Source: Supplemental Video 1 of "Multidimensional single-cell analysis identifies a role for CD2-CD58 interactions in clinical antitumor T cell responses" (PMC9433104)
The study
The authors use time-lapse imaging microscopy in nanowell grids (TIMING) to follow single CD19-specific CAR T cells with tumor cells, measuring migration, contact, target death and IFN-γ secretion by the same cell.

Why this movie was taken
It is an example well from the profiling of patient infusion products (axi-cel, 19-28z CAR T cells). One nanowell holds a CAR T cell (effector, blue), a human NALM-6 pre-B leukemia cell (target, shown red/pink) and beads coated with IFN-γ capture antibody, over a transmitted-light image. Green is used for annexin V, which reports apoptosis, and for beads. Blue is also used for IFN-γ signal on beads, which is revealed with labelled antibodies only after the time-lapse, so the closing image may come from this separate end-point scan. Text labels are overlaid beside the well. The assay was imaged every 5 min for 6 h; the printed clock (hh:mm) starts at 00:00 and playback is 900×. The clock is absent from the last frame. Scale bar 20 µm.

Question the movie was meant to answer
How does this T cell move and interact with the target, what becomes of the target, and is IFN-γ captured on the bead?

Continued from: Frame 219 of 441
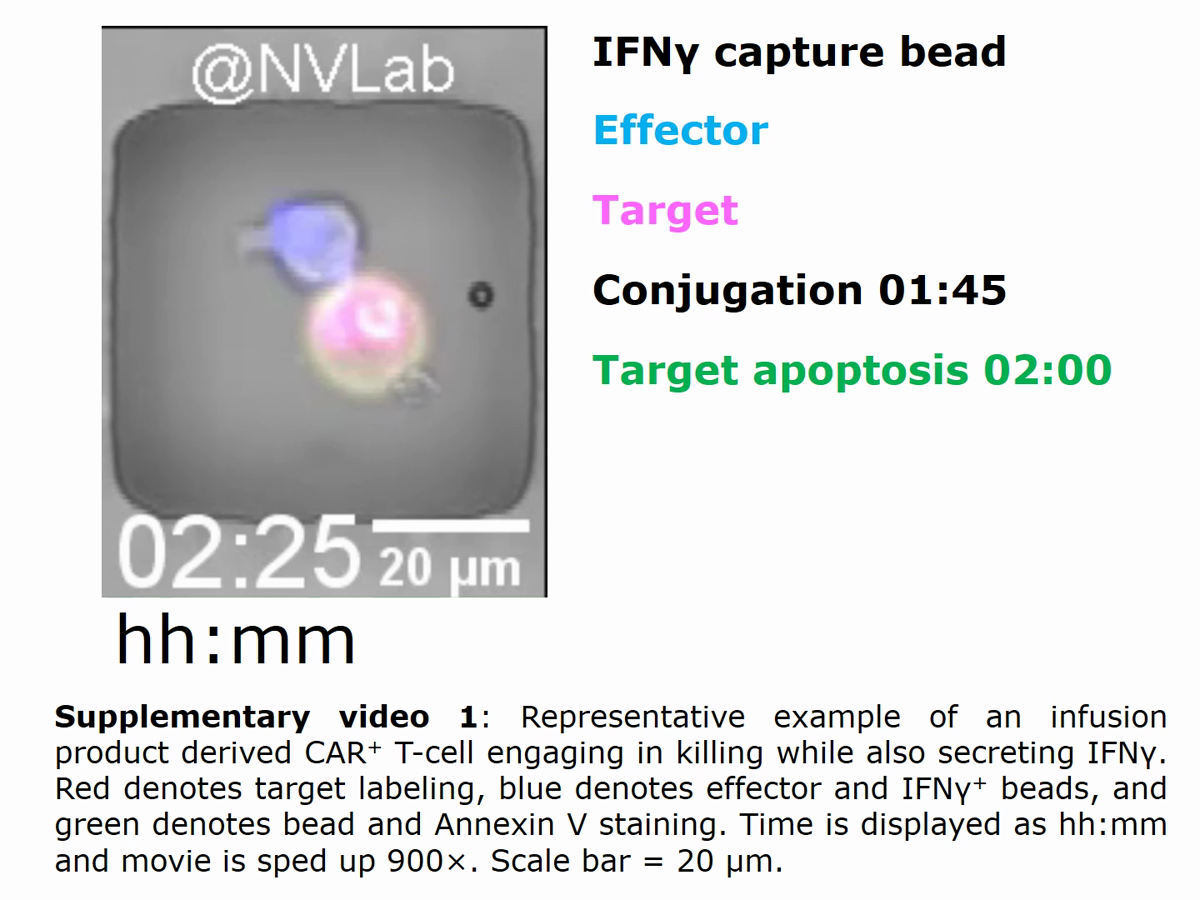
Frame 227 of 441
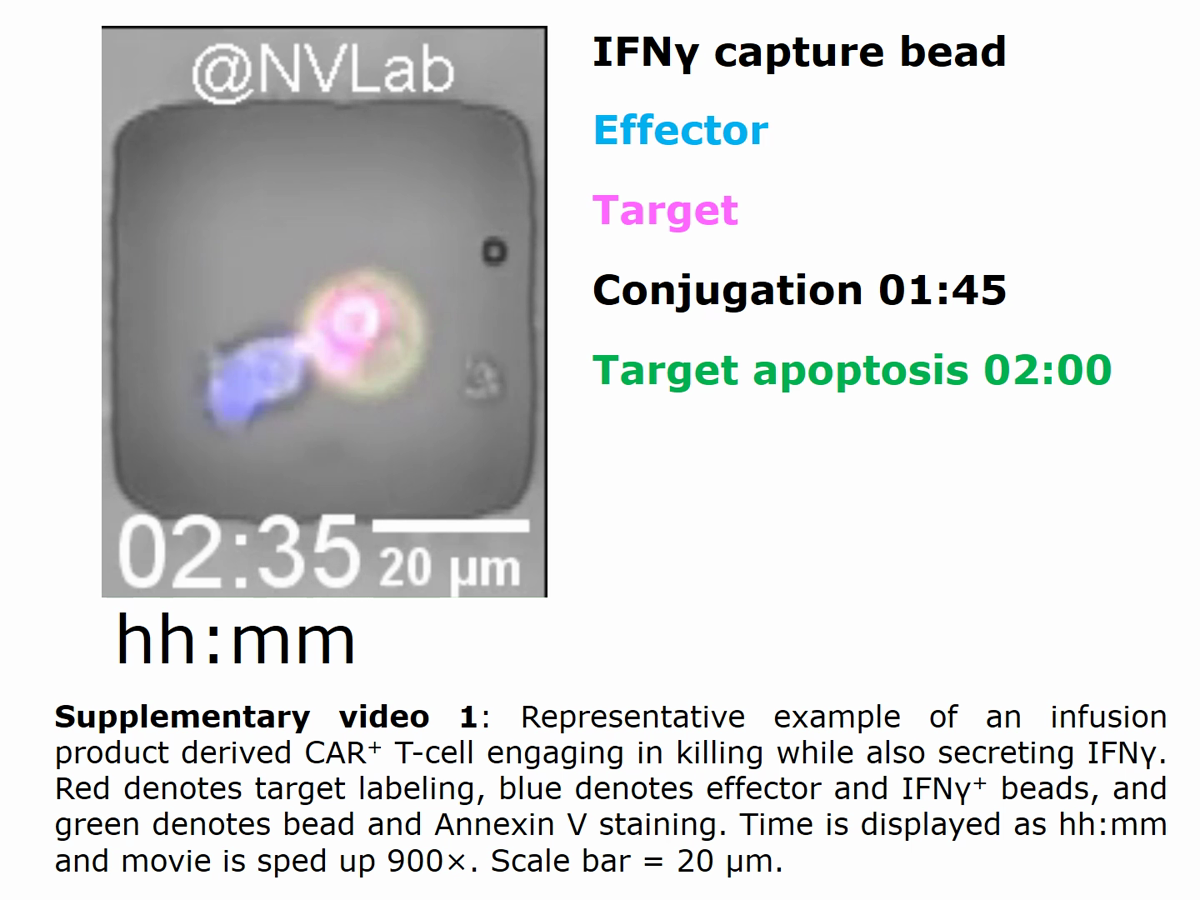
The CAR T cell is pulling against its dying target without breaking free, and the strain now shows at the junction. Its earlier side process is no longer distinct by 02:30. By 02:35 the cell has stretched to about 15 µm, with a broad, lobed far end and a narrow neck at the target. The broad end is probably the leading edge, with the attachment trailing behind. The cell moves about 2 µm/min, yet it travels in an arc, swinging another 80-85° around the target as if tethered.

The leukemia cell's bright label patch and annexin V-rich crescent turn in the same direction, but only by about 40-55°. The pair therefore pivots together only in part, and the rest is probably sliding or bending at the contact; drift may contribute. Target label now tapers into the neck, probably a drawn-out adhesion. Trogocytosis, seen with CAR T cells elsewhere, is possible, but signal overlap cannot establish transfer.

The target is now 15-16 µm across, with its label concentrated on the contact side and much weaker in the pale crescent, as expected for a persistent blister without complete lysis.

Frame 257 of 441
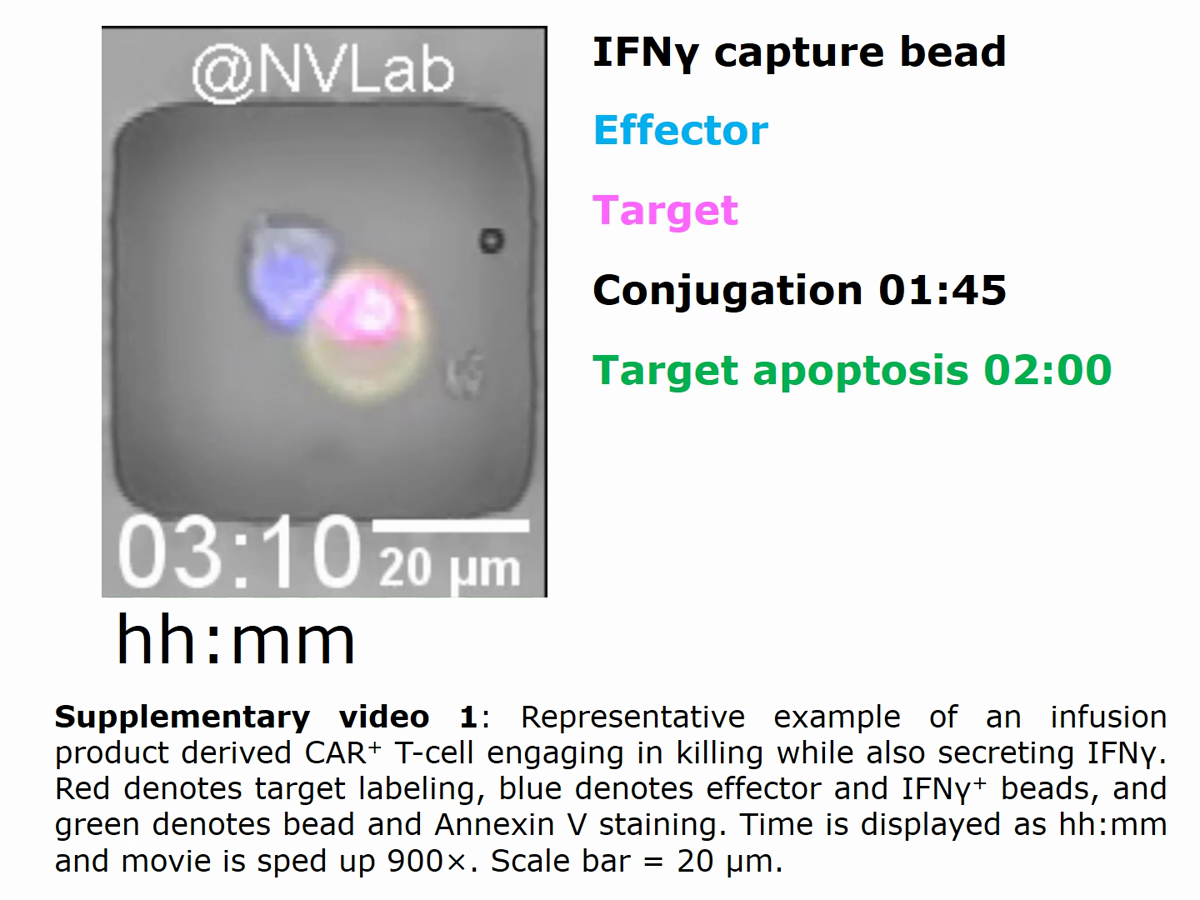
The CAR T cell stops straining away and begins crawling around its dying target, still attached 85 minutes after conjugation. By 02:40 it has recoiled into a round cell on a short neck, and the target's label cap turns back by about 45° although the T cell keeps its bearing, as if a twist at the junction had been released. The tapered target label at the junction has withdrawn, leaving no evident patch on the T cell and giving no support to trogocytosis. By 02:55 the neck is gone and the T cell rests directly against the target.

At 03:00 it spreads a thin, weakly labelled sheet along the target, probably an actin-rich lamellipodium with little cell-body dye. At 03:05 the T cell briefly rears up: its labelled body blurs while a small, bright, dye-poor end projects from it, probably because part of the cell has lifted off the floor and out of focus. By 03:10 it lies flat again with a broad front pointing away, and it has swung about 50° since 02:55. The target's label cap and pale annexin V-positive region turn much less, so the earlier partial pivoting does not explain this move.

The NALM-6 cell has widened slightly to about 16 µm, with its label sharply concentrated on one side, consistent with a stable blister rather than full lysis. Continued contact could prolong CAR signalling, but the IFN-γ outcome remains unread.

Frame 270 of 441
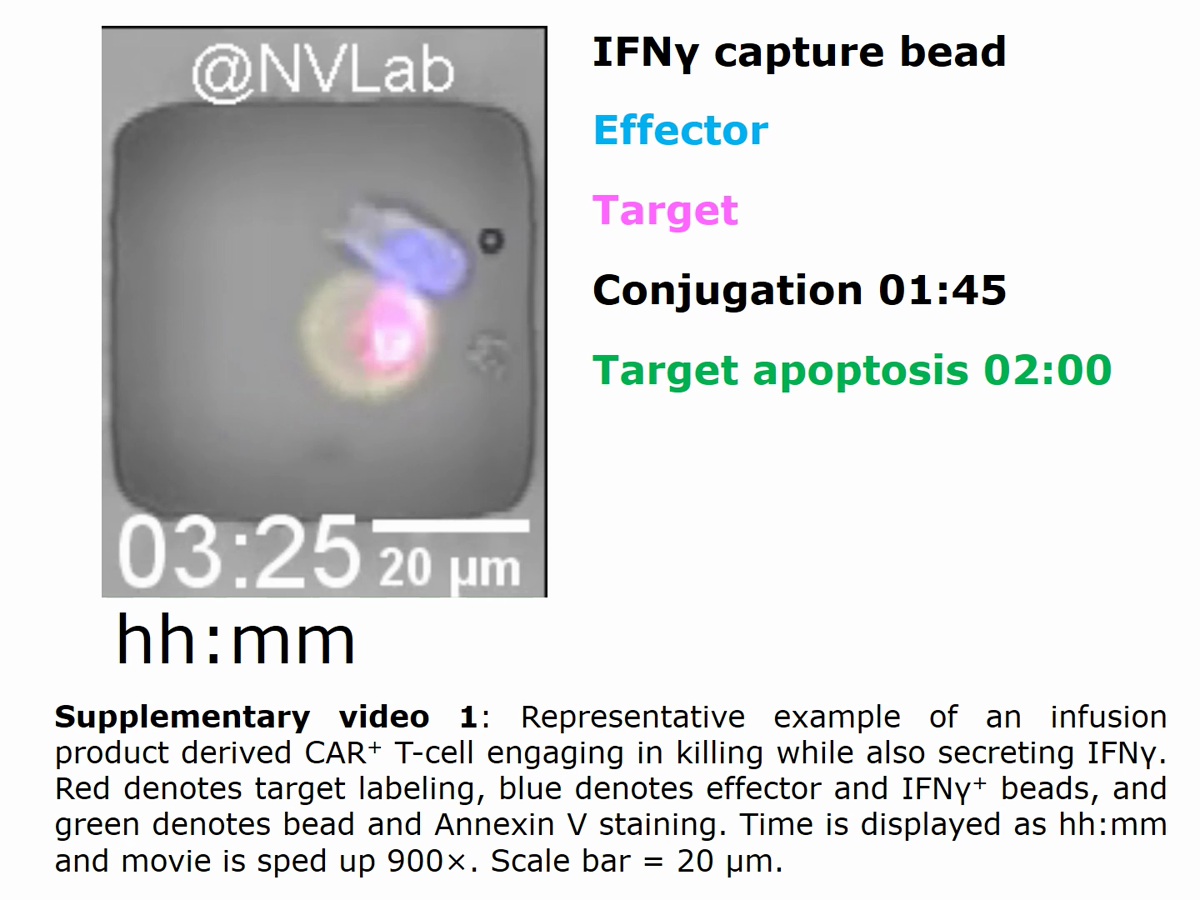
The CAR T cell makes its fastest sweep yet around the dying target but still does not detach, 100 minutes after conjugation. It rounds briefly at 03:15, then swings about 55-60° by 03:20, its centre moving roughly 13 µm in 5 minutes, while stretched from a narrow junction with a thin process at its far end. The target's label cap turns a similar amount in the same direction, so this move again fits the pair pivoting together, unlike the preceding crawl.

By 03:25 the T cell lies across the target, about 19 µm long and joined along its flank. Ragged, weakly labelled protrusions extend from one end, while the smooth, dye-rich end has moved close to the bead. The protrusions could be a new front or a trailing edge; direction is unclear. Nearness to the bead does not show secretion.

The NALM-6 cell keeps its annexin V-positive blister. Its label stays on one side, tapering toward the junction, which suggests renewed tension without evident lysis.

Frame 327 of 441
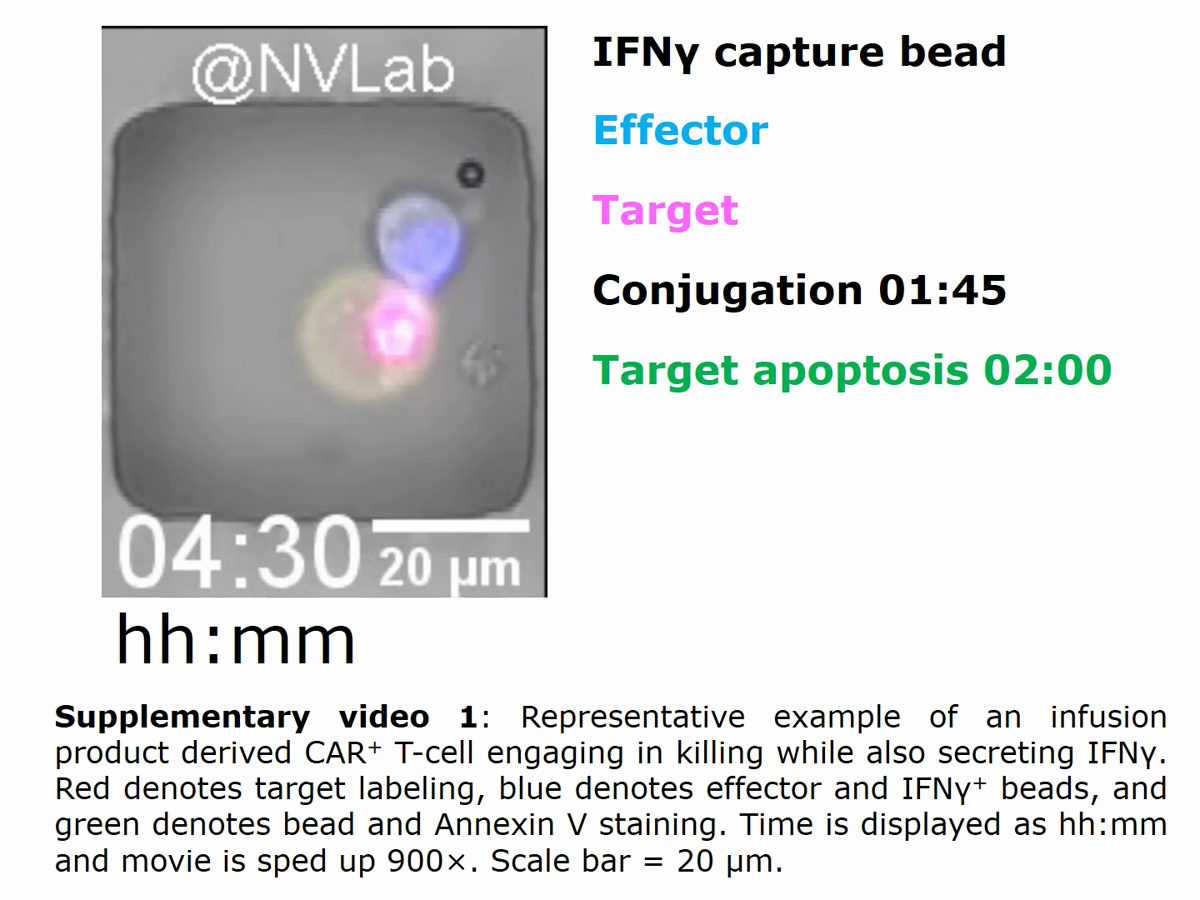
The CAR T cell stays attached to its dying target, repeatedly trying to leave but getting nowhere, 165 minutes after conjugation. By 03:35 it has rounded up toward the side where the ragged processes lay at 03:25, suggesting they were a leading edge. At 03:45 it stretches again, its dye-rich end at the target and thin protrusions reaching outward, and by 03:50 it is about 22 µm long, with a long dye-poor front reaching toward the wall. The attachment holds, and by 03:55 the cell has recoiled to a round shape on another bearing. It then rocks about 65° one way by 04:15 and partly back by 04:30. The actin-driven front probably cannot overcome the remaining adhesion.

The target's label cap turns by a similar amount between 03:55 and 04:15 and tapers toward the junction, again fitting a pair pivoting together. The coupling is not constant: at 03:40 the cap swings about 60-70° the opposite way to the T cell's small shift and is back by 03:45, so the target can also roll under the contact. The annexin V-positive blister is little changed and the label persists in a cell now 16-17 µm across, so complete lysis is not evident.

The T cell shows no evident annexin V signal. Release may be delayed, and prolonged contact is linked elsewhere to stronger cytokine output [PMC10175623], but continued CAR signalling and IFN-γ capture remain unseen.

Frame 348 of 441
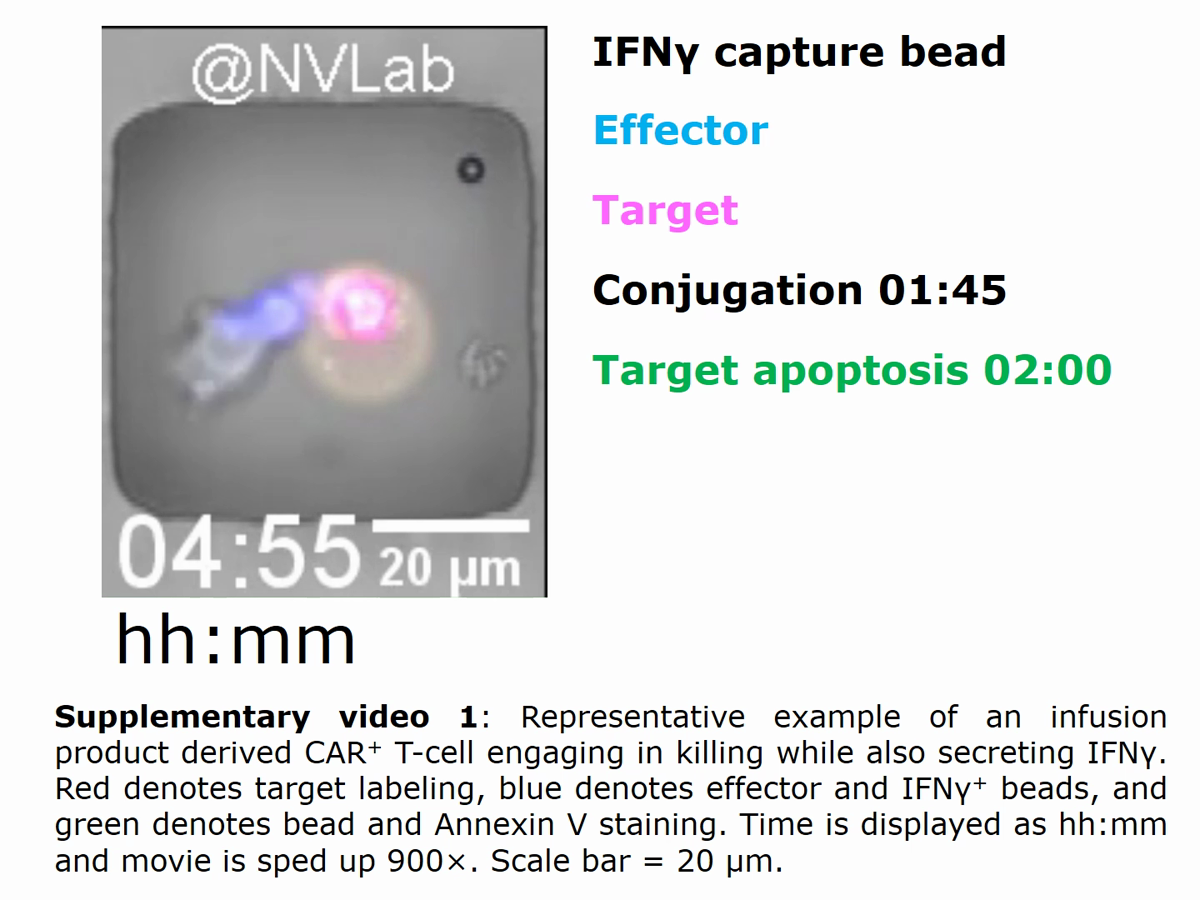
The CAR T cell makes another strong attempt to leave the dying target, but a narrow junction still holds it 190 minutes after conjugation. Through 04:45 it stays round on the leukemia cell, rocking only slightly. At 04:50 it spreads a broad, weakly labelled sheet away from the contact, and by 04:55 its centre has moved roughly 17 µm, leaving the cell stretched to about 22 µm. The stretch is as long as at 03:50, but this time the labelled body has swung about 75° around the target rather than staying by the contact. It travels the way the sheet pointed, supporting the view that the dye-poor ruffles are the actin-driven front here, while the dye-rich body trails as a probable uropod holding the junction.

The target's label cap turns the same way but less than the T cell does, so partial pivoting is probably combined with sliding or bending at the contact. Target signal tapers into the neck, again suggesting a drawn-out adhesion; transfer cannot be judged. The annexin V-positive blister persists without complete lysis, and the T cell's vigorous repolarization, with no evident annexin V signal, shows that it remains viable.

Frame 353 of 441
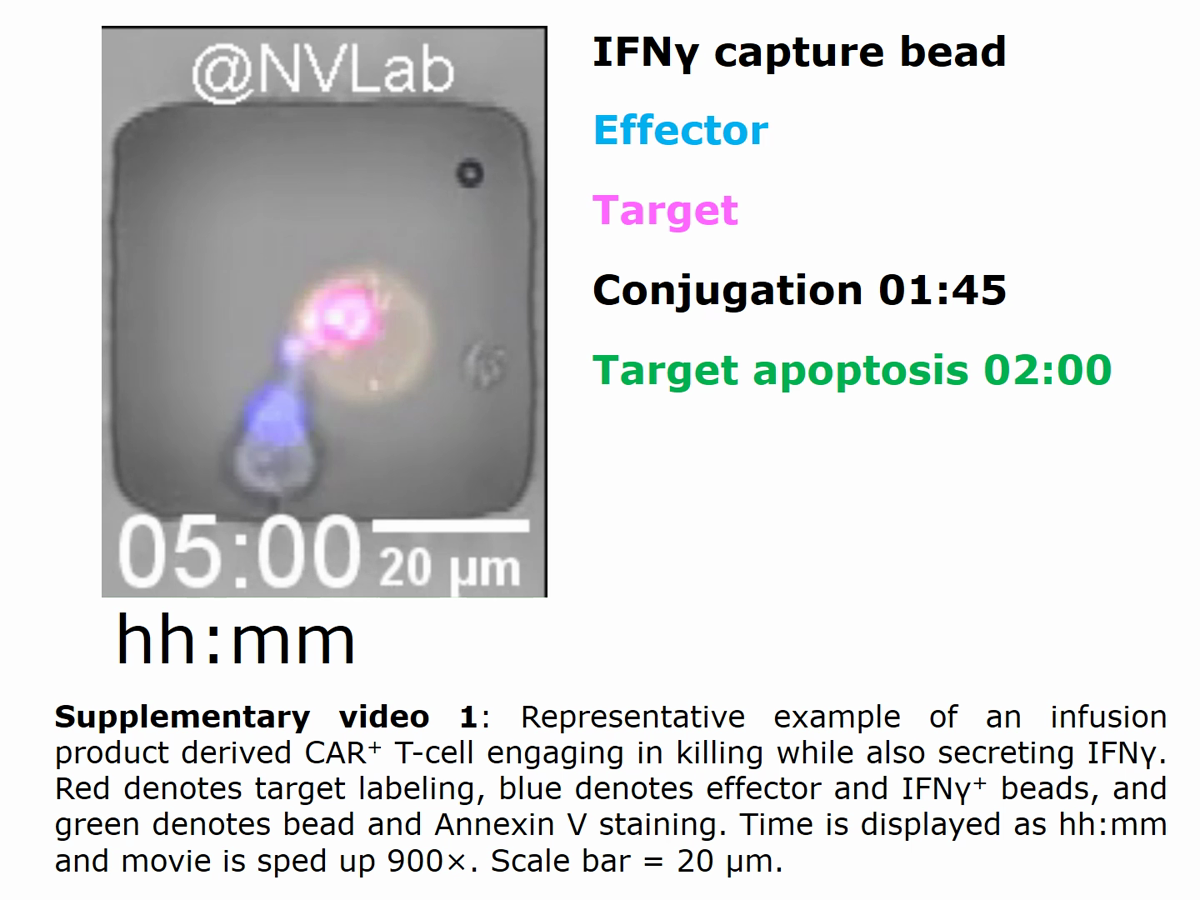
The CAR T cell is close to pulling free of the dying target, but a thin strand still joins them 195 minutes after conjugation. Over 5 minutes its centre moves about 14 µm, nearly 3 µm/min, swinging around the target toward the well wall. Its junction has drawn out to several µm, with a broad front leading and a tapering, dye-rich rear, probably a uropod or retraction fibre under tension. The front is now a smooth, thick lobe, so the dye-poor region probably includes cell body as well as the thin lamellipodium inferred earlier.

A bright knot with both labels sits on the strand, and target signal tapers into it. It is probably a remnant of the adhesion; trogocytosis becomes more plausible, but overlap alone cannot show transfer. The target's label cap turns about 45° with the T cell, so the tether still transmits force. The annexin V-positive blister persists without evident lysis.

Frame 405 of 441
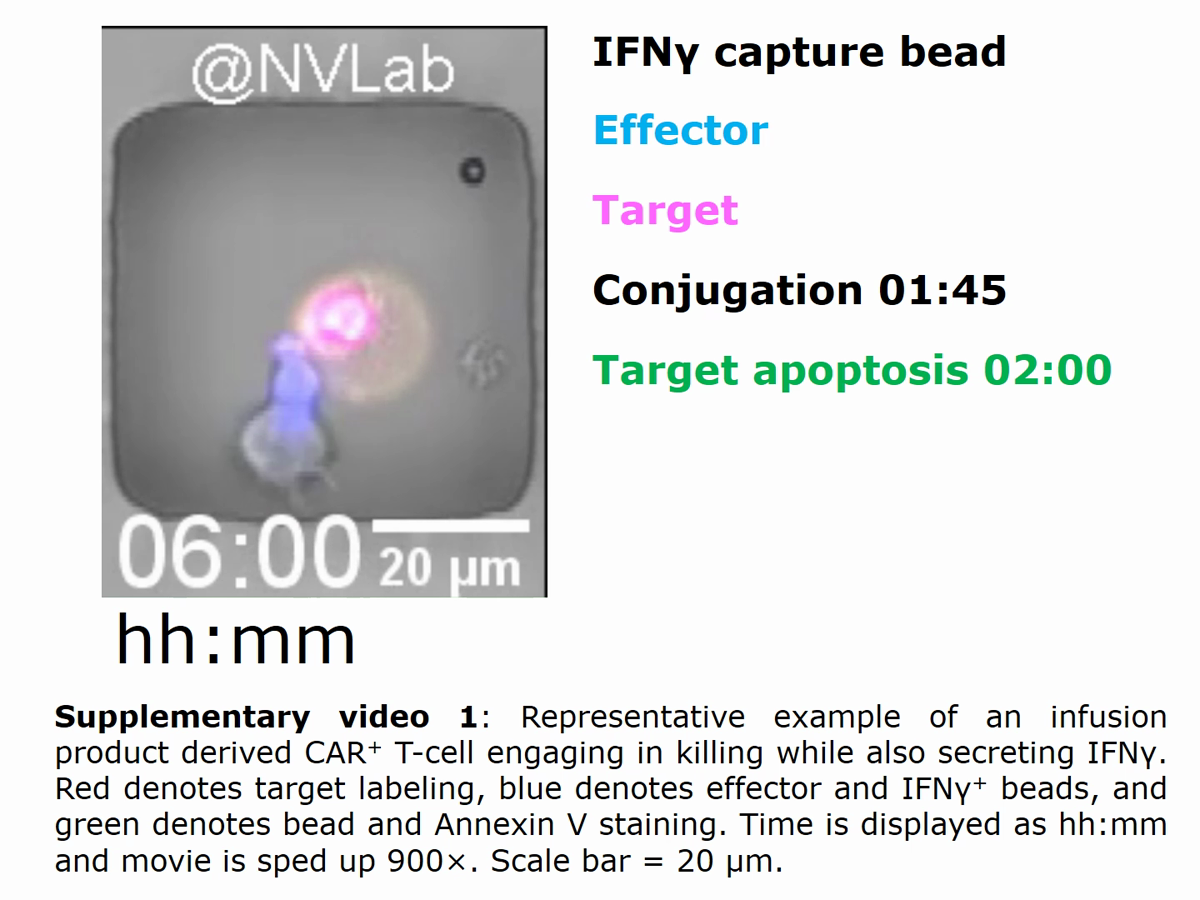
The CAR T cell fails to break free: the strand that looked close to parting at 05:00 holds, and the pair is still joined at the end of the 6 h assay, 255 minutes after conjugation. Within 5 minutes, by 05:05, the T cell has recoiled into a round cell against the target. By 05:10 a dye-poor protrusion reaches along the target's flank, but the cell is round again from 05:15. It sprouts thin processes at 05:30, stretches out from 05:40 and reaches about 25 µm by 05:50 with a constricted waist. By 06:00 it has shortened and swung to another bearing. Its actin-driven front evidently re-forms repeatedly, while the dye-rich rear stays anchored, perhaps by integrin or residual CAR-CD19 adhesion.

The knot carrying both labels is not distinct after the recoil, weakening the case for trogocytosis, although a faint one appears at the junction at 06:00. The NALM-6 cell keeps its annexin V-positive blister and concentrated label four hours after apoptosis was scored, without complete lysis. The annexin V signal over the pale region has faded by roughly a fifth since 05:00 and its tint shifts slightly toward the target label; this could be bleaching or slow spread of dye. The T cell remains viable, but the bead's IFN-γ result still awaits staining.

